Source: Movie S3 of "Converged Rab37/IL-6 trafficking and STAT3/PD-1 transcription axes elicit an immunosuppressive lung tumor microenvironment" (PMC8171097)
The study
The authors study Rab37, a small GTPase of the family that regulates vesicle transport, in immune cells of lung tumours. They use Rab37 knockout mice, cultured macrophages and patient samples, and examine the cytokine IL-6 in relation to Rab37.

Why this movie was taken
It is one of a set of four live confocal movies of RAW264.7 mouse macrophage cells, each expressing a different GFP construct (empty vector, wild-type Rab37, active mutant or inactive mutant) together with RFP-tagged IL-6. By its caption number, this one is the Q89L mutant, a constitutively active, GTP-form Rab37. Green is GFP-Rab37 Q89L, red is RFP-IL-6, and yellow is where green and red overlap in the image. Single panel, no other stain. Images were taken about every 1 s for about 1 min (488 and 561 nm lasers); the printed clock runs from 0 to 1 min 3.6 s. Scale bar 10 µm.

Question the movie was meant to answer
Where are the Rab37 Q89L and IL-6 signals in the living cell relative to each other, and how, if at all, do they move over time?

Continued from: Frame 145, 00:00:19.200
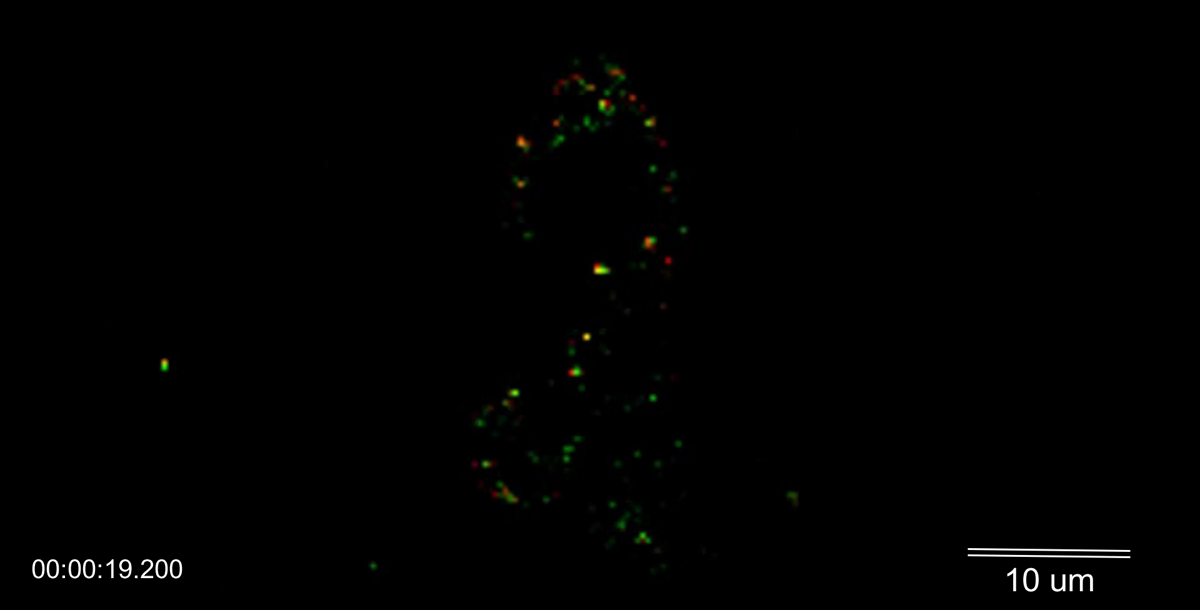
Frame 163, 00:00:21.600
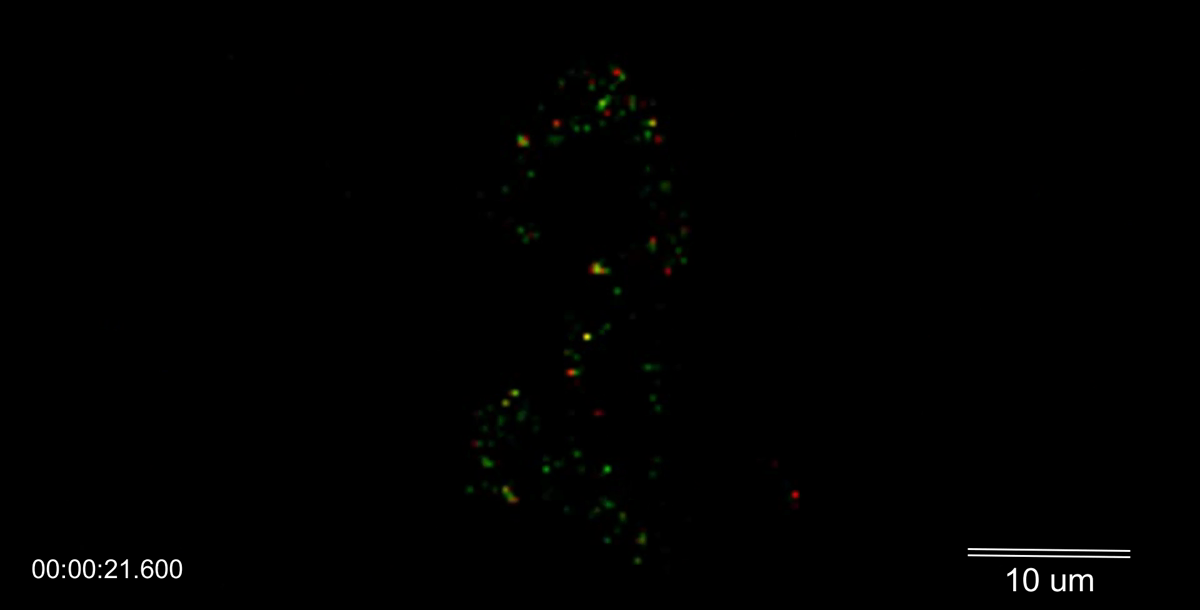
Rab37 stays with an IL-6 carrier in the narrow body longer than in its earlier brief gains: the upper punctum has kept strong overlap in one spot for about 12 s, far beyond the scan blending. This suits active Rab37 held on the carrier membrane, or a lasting dock, better than a passing vesicle. Its lower neighbour keeps IL-6 and Rab37 side by side as Rab37 weakens, so the two anchored sites differ.

Beyond the nucleus, an IL-6-weighted punctum on one flank gains Rab37, while a nearby one loses Rab37 and is left with IL-6. The compartment beside the nucleus keeps its Rab37 tail, which briefly looks like a separate spot, then dims with some IL-6 beside it. A Rab37 punctum shows about 1.7 µm away in two images that share a scan, so it was probably caught only once, and no track shows it budding off.

Outside the cell, the free mixed spot vanishes. Another, which has sat still about 7 µm away since the start, turns IL-6-only: its balance swings as widely as at carriers inside, although no secretory traffic is expected there. No joint run or release is visible.

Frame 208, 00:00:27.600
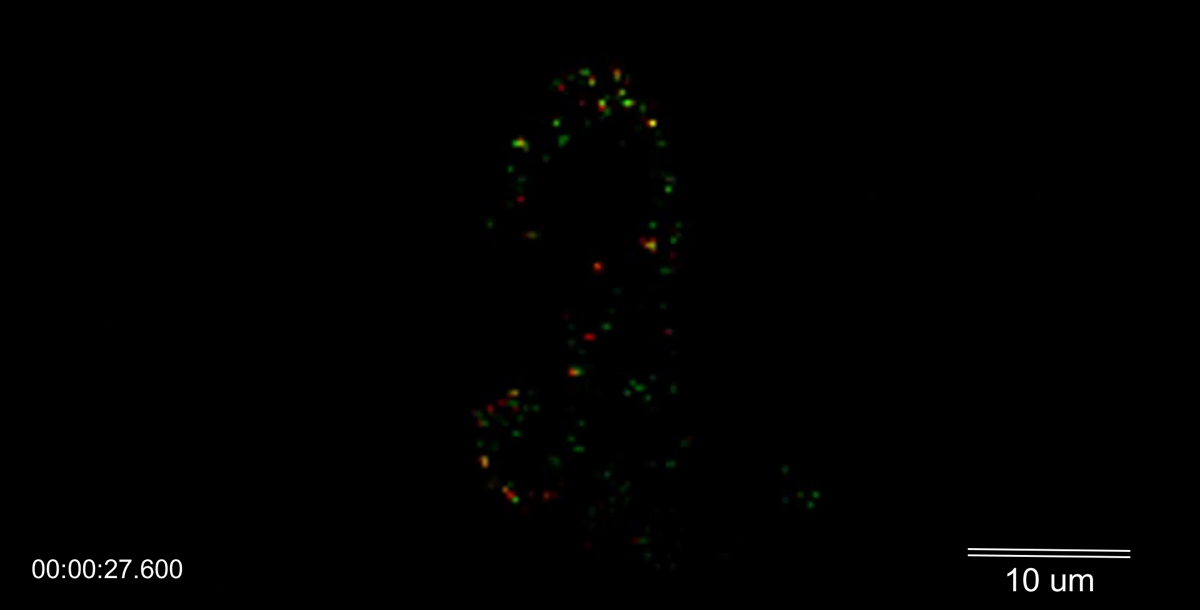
Active Rab37 leaves two of the steadiest IL-6 carriers while the IL-6 stays behind. In the narrow body, the upper punctum keeps its overlap until about 25 s, some 15 s in all, then loses nearly all Rab37 within about a second while IL-6 remains. The hold I favoured was therefore long but reversible. The compartment at the nuclear edge facing the narrow body first draws into a compact, brighter mixed core, then dims and ends as IL-6 with little detectable Rab37. Both losses exceed the usual scan-to-scan scatter. A GTP-locked Rab should not come off readily, since the extraction factor GDI takes GDP-bound Rabs (PMC2043495), so departure of a neighbouring Rab37 vesicle seems likelier at both; movement in depth should have dimmed the narrow-body IL-6 too.

The opposite flank behaves otherwise: IL-6 there about triples and Rab37 roughly doubles, holding overlap for about 5 s. Beyond the nucleus, one anchored site goes from IL-6 only to mixed to Rab37 only. That could be cargo leaving, but the stationary spot outside the cell passes through a similar sequence before giving way to scattered Rab37 spots, so the order alone is not evidence of secretion. No fast joint run appears.

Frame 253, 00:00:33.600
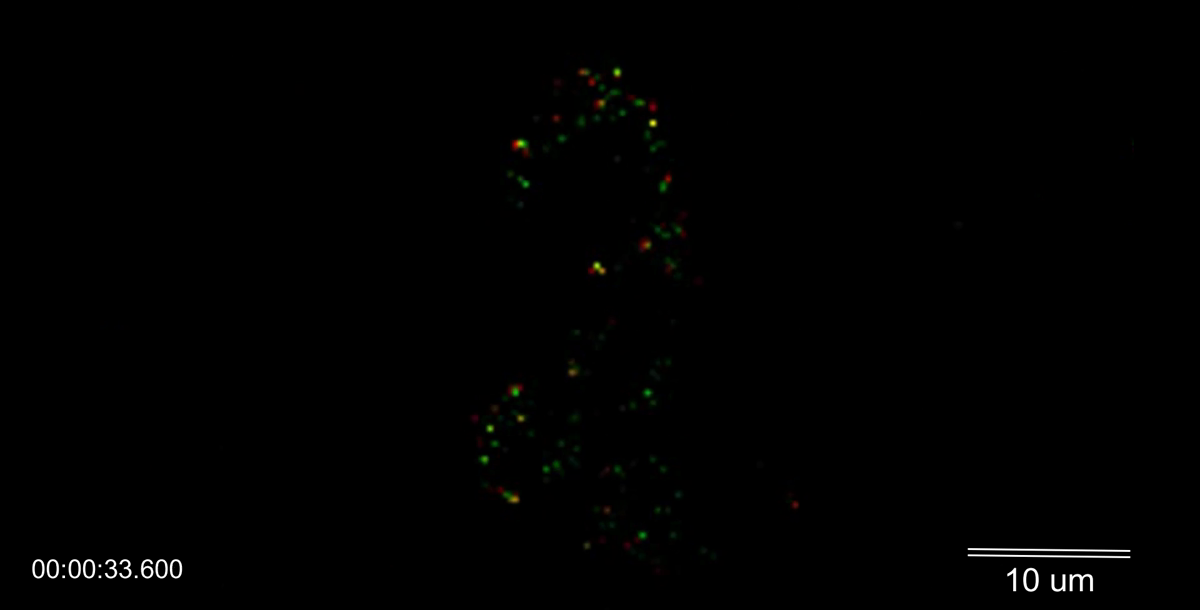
Active Rab37 returns to an IL-6 carrier that had been left without it. At the nuclear edge facing the narrow body, IL-6 stays alone for about 3 s, then gains weak overlap, a strong Rab37 spot to one side, and finally a closely joined mixed pair. That order suits a Rab37 vesicle docking or a Rab37-bearing endosomal domain swinging into focus, and it weakens any reading of the earlier loss as permanent.

A punctum on the far side of the nucleus keeps bright overlap in one place throughout, the best case for lasting association at a fixed site. The large mixed compartment on the nuclear flank adds something stronger: since the start it has crept roughly 0.7 µm along the nuclear edge and outward, with the centres of Rab37 and IL-6 shifting together. Slow joint displacement like this suits one endosome or a tightly tethered cluster.

In the narrow body, the upper IL-6 punctum holds for about 4 s after losing Rab37, then drops out within about 2 s, while its lower neighbour separates into IL-6 with Rab37 beside it and then dims. Secretion is possible at the upper site, but so is departure from focus. The far lobe's rim shifts from IL-6 toward Rab37. A Rab37 spot nearly 6 µm outside the cell was probably caught in one scan. No carrier makes a fast joint run.

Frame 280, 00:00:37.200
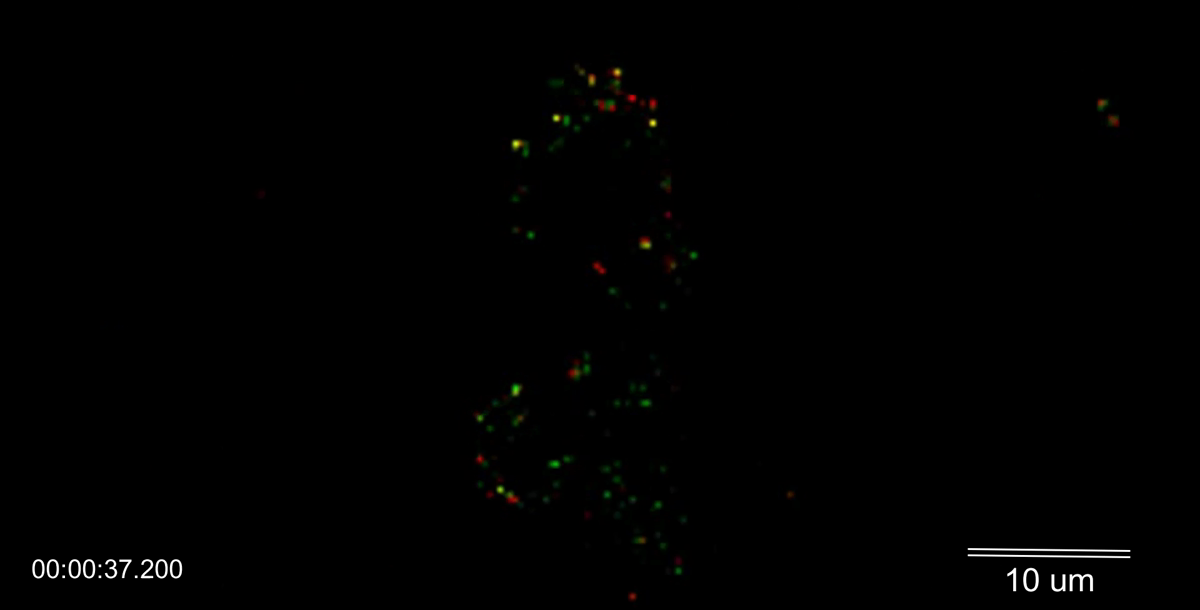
Active Rab37 leaves the IL-6 carrier at the nuclear edge facing the narrow body, so the return I described was brief. The pair loses Rab37 over about 3 s and ends as IL-6 alone in the same place. Separate Rab37 puncta appear about 1.6 µm away before the loss is complete. They could be departing membrane, but no track links them, and movement in depth remains possible.

Two other nuclear-edge carriers go the opposite way. About 3 µm from this site, an IL-6-weighted compartment gains Rab37 overlap and keeps it. On the other flank, the slowly creeping compartment draws its side-by-side signals into a compact mixed core with a Rab37 tail, suggesting docking or regrouped endosomal domains. The mixed punctum across the nucleus stays unchanged, strengthening the case for lasting association there.

Narrow-body IL-6 at the lower site separates from Rab37 again. Some 26–28 µm outside the cell, a particle bright in both signals drifts at about 1 µm per second; the two spots in one image are its successive positions. It is probably debris or a shed fragment in the medium. It shows that overlap alone does not identify a secretory carrier, and that so bright a joint run would be visible in a dark field. None is traceable inside the crowded cell.

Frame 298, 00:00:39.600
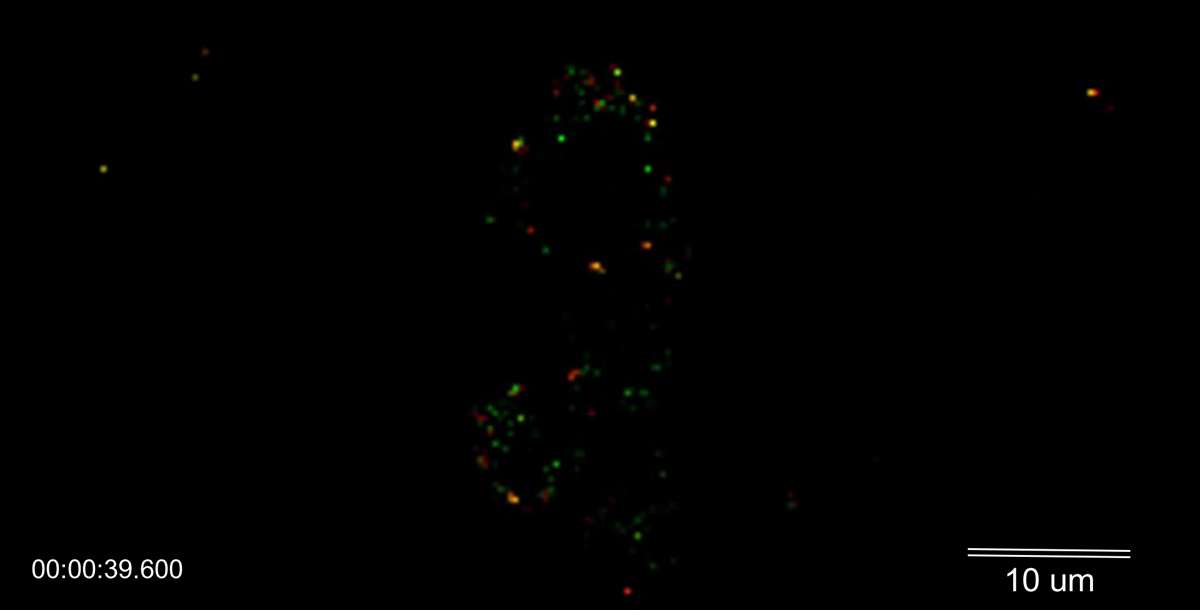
Active Rab37 comes back to the IL-6 carrier at the nuclear edge facing the narrow body, which had just lost it. IL-6 stays in place while overlap returns within about 2.4 s; blended scans make one gain look like two steps. This time Rab37 appears on the carrier without first showing as a spot beside it. Docking of a small Rab37 vesicle or a Rab37-bearing domain moving into focus would both fit.

On the far lobe's rim, an IL-6-weighted carrier also gains overlap, and a Rab37-rich neighbour about 1 µm away vanishes as it does so. Merging is possible, but that neighbour was probably seen in only one scan and no contact is resolved. In the narrow body, mixing is brief before IL-6 and Rab37 separate again, and the upper carrier remains absent. The nuclear-edge compartment I said was keeping Rab37 now turns IL-6-weighted, so that gain was fading.

The mixed punctum across the nucleus persists, about 13 s after its overlap became strong. Outside the cell, the doubly labelled particle drifts on, and a second appears about 26 µm away on the other side, again limiting any secretory reading of overlap.

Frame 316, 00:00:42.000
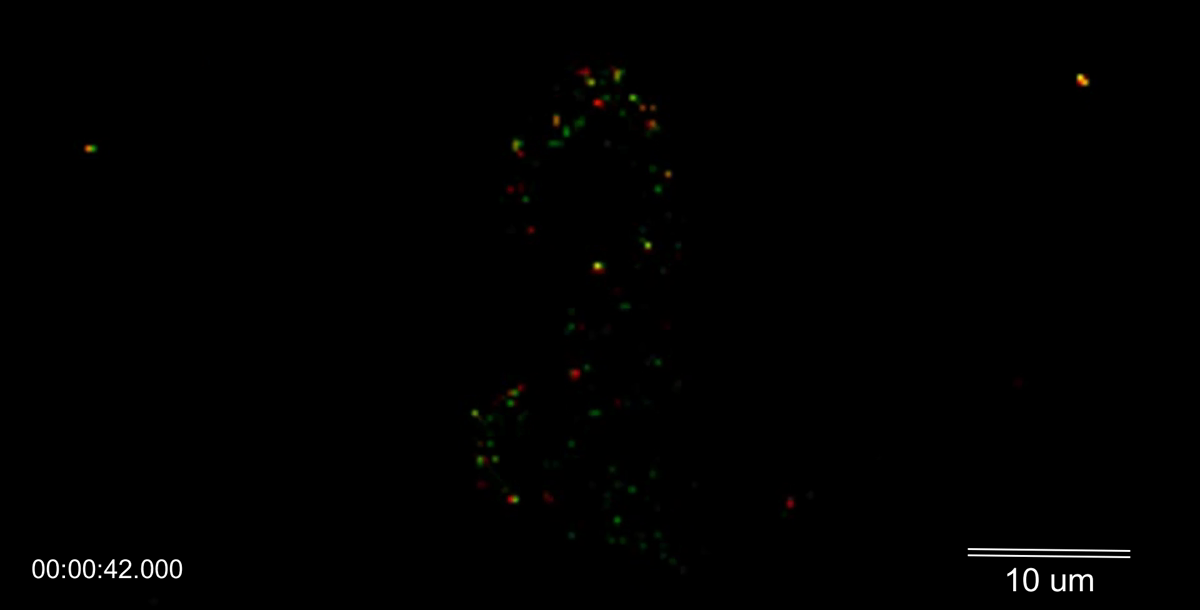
Rab37 makes up a larger share of the signal at two anchored IL-6 carriers at the nuclear edge facing the narrow body, but only one clearly gains it. About 3 µm from the tailed compartment, Rab37 roughly doubles while IL-6 falls, so the gain there had not simply faded. In the tailed compartment, Rab37 dips and recovers to its earlier level as IL-6 falls by a fifth, leaving a more mixed core with IL-6 at its lower edge. Loss of IL-6 signal, through movement in depth or noise, therefore explains as much as recruitment or docking of Rab37 membranes.

Elsewhere the association loosens. On the far side of the nucleus, the bright mixed carrier dims in both signals, Rab37 more than IL-6, ending roughly 14 s of strong overlap; another becomes Rab37-weighted with IL-6 beside it. The carrier on the far lobe's rim separates into adjacent IL-6 and Rab37, arguing against the merger I suggested. The lower narrow-body carrier keeps IL-6 with only faint Rab37 nearby.

These opposing changes argue against a uniform channel shift. The doubly labelled particle outside the cell stops drifting after almost 5 µm. No fast joint run or release is visible inside.

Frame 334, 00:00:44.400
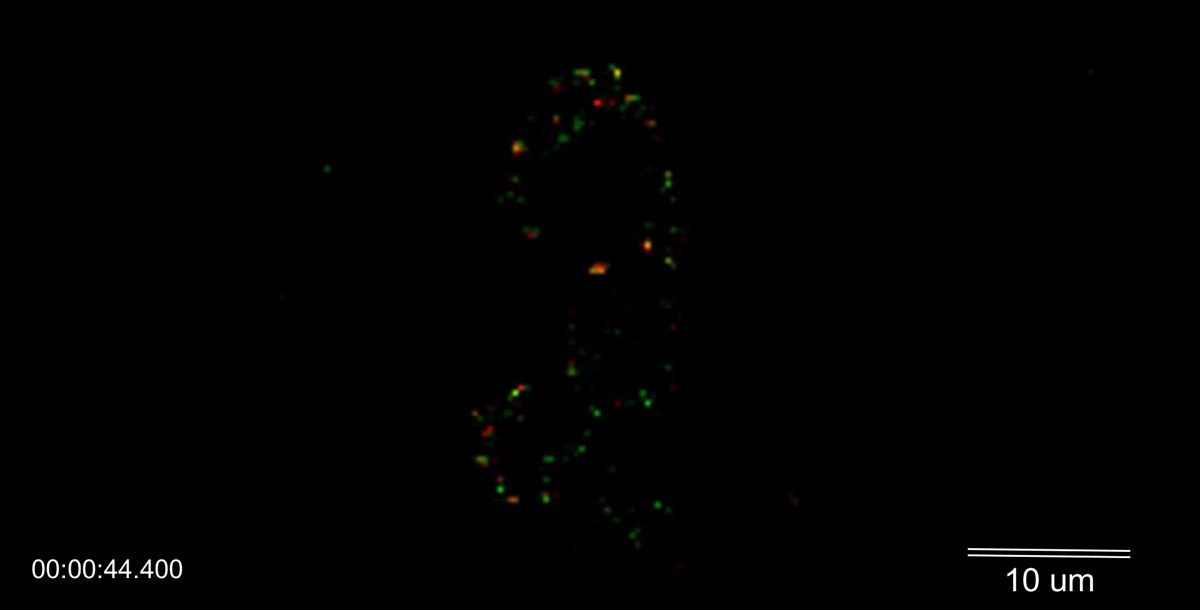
IL-6 signal rises at both carriers at the nuclear edge facing the narrow body, and this, rather than loss of Rab37, turns them IL-6-weighted. In the tailed compartment IL-6 increases by about two-thirds while Rab37 stays level; in its neighbour, about 3 µm away, IL-6 more than doubles and Rab37 falls only by about a fifth. Neither moves appreciably. Delivery of IL-6 to both would fit, but two sites brightening together in one channel could also share a small shift in depth or detection.

The far lobe does not follow. Rab37 strengthens beside IL-6 on its upper rim, and the side-by-side pair on its lower rim draws into an IL-6-weighted overlap. In the narrow body, the lower IL-6 punctum first gains Rab37 at its edge, then loses most of its IL-6; fusion or departure from focus would both fit.

On the nuclear flank, the creeping compartment is now roughly 0.9 µm from where it began, still with Rab37 and IL-6 together. Rab37 puncta, mostly without IL-6, form an arc across the far lobe; they may line a large vacuole or a second nucleus, though a chance array is possible. Mixed spots outside the cell vanish by the last image. No fast joint run is traceable.

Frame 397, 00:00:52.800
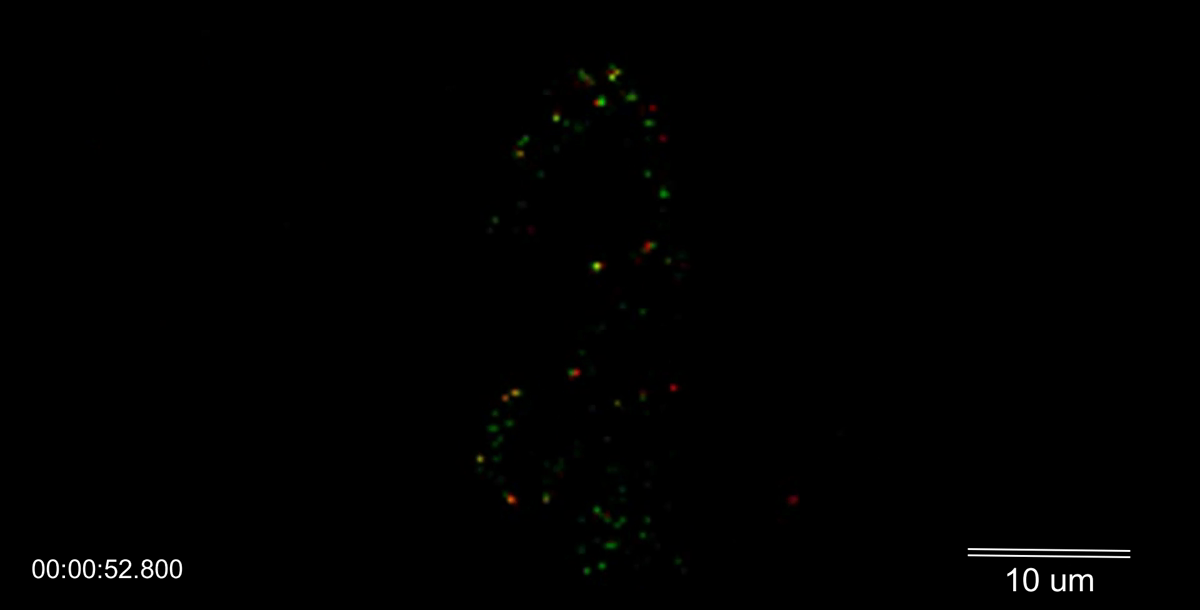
Active Rab37 overlaps an IL-6 carrier on the far side of the nucleus for about 4 s, and then the IL-6 is lost. The carrier never shifts: it goes from IL-6-weighted to strongly Rab37-rich, through balanced overlap, to faint Rab37 alone. Release or sorting of cargo would fit, but so would movement in depth. A neighbour about 1.7 µm away also gains Rab37 but keeps IL-6 at its edge.

At the nuclear edge facing the narrow body, Rab37 in the tailed compartment doubles within about 2.4 s as IL-6 falls by more than half, its strongest Rab37 excess so far; the carrier beside it also gains Rab37. They then diverge. One opens into an arch with two ends about 0.6 µm apart, only two image samples, then becomes a compact mixed spot; a curved endosome, clustered vesicles or noise could draw that shape. The other ends IL-6-weighted. A shared depth shift therefore cannot explain everything.

IL-6 at the lower narrow-body site returns within 1.5 s, so its loss was not fusion. At the upper site, by contrast, only a brief mixed spot appears. The Rab37 arc in the far lobe disperses, weakening my vacuole-or-nucleus reading. The stationary spot about 7 µm outside the cell switches from Rab37 to IL-6, again limiting any trafficking interpretation.

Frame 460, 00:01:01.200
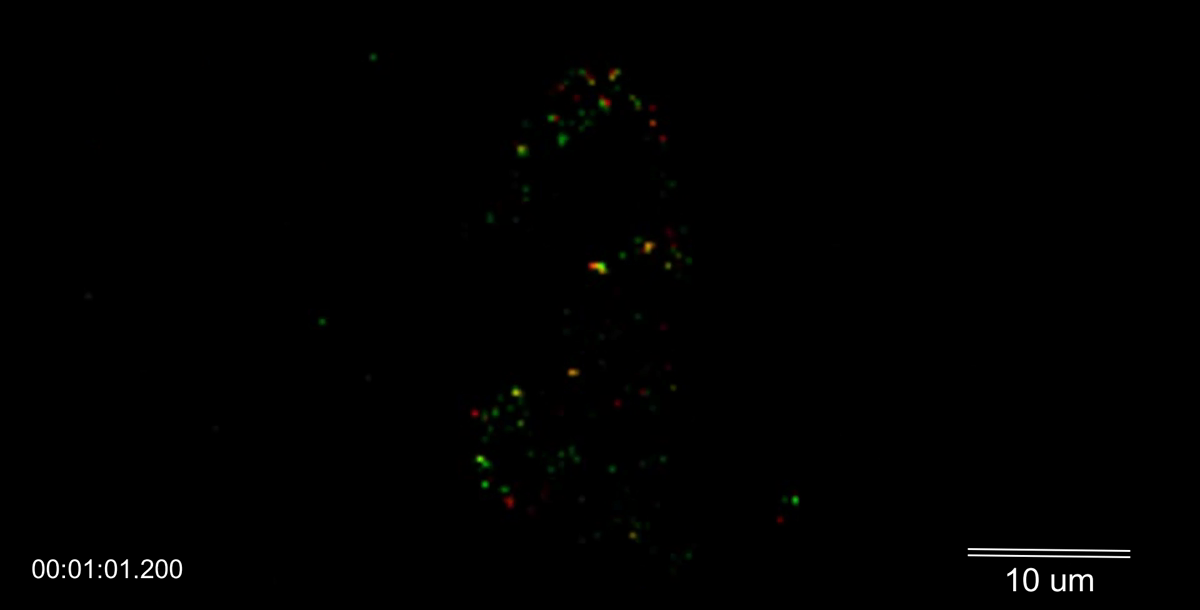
Active Rab37 and IL-6 now sit at opposite ends of one anchored compartment at the nuclear edge facing the narrow body, with overlap between them. IL-6 first builds beneath the Rab37-rich spot, the compartment reopens into an arch, dims, then brightens with IL-6 at one end and Rab37 at the other, within about 1 µm. The arch recurs, as a curved endosome with separate domains or a stable vesicle cluster would, but it spans only three image samples, so this remains tentative. The carrier beside it goes from balanced to IL-6-weighted and partly back.

On the far lobe's lower rim, one site passes from IL-6-rich through mixed to Rab37-rich, then back to IL-6 within about 8 s, a slower swing than the usual scan-to-scan scatter. IL-6 at the lower narrow-body site vanishes briefly, then returns mixed with Rab37. Neither loss was therefore lasting secretion. The upper narrow-body site is different: its IL-6 has stayed away for most of the time since about 34 s, so release or permanent departure from focus both remain open there.

Some puncta remain unmixed: a Rab37 clump inside the nuclear edge persists about 4 s, while IL-6-only spots in the lobe appear in two images that share a scan. No fast joint run is traceable.

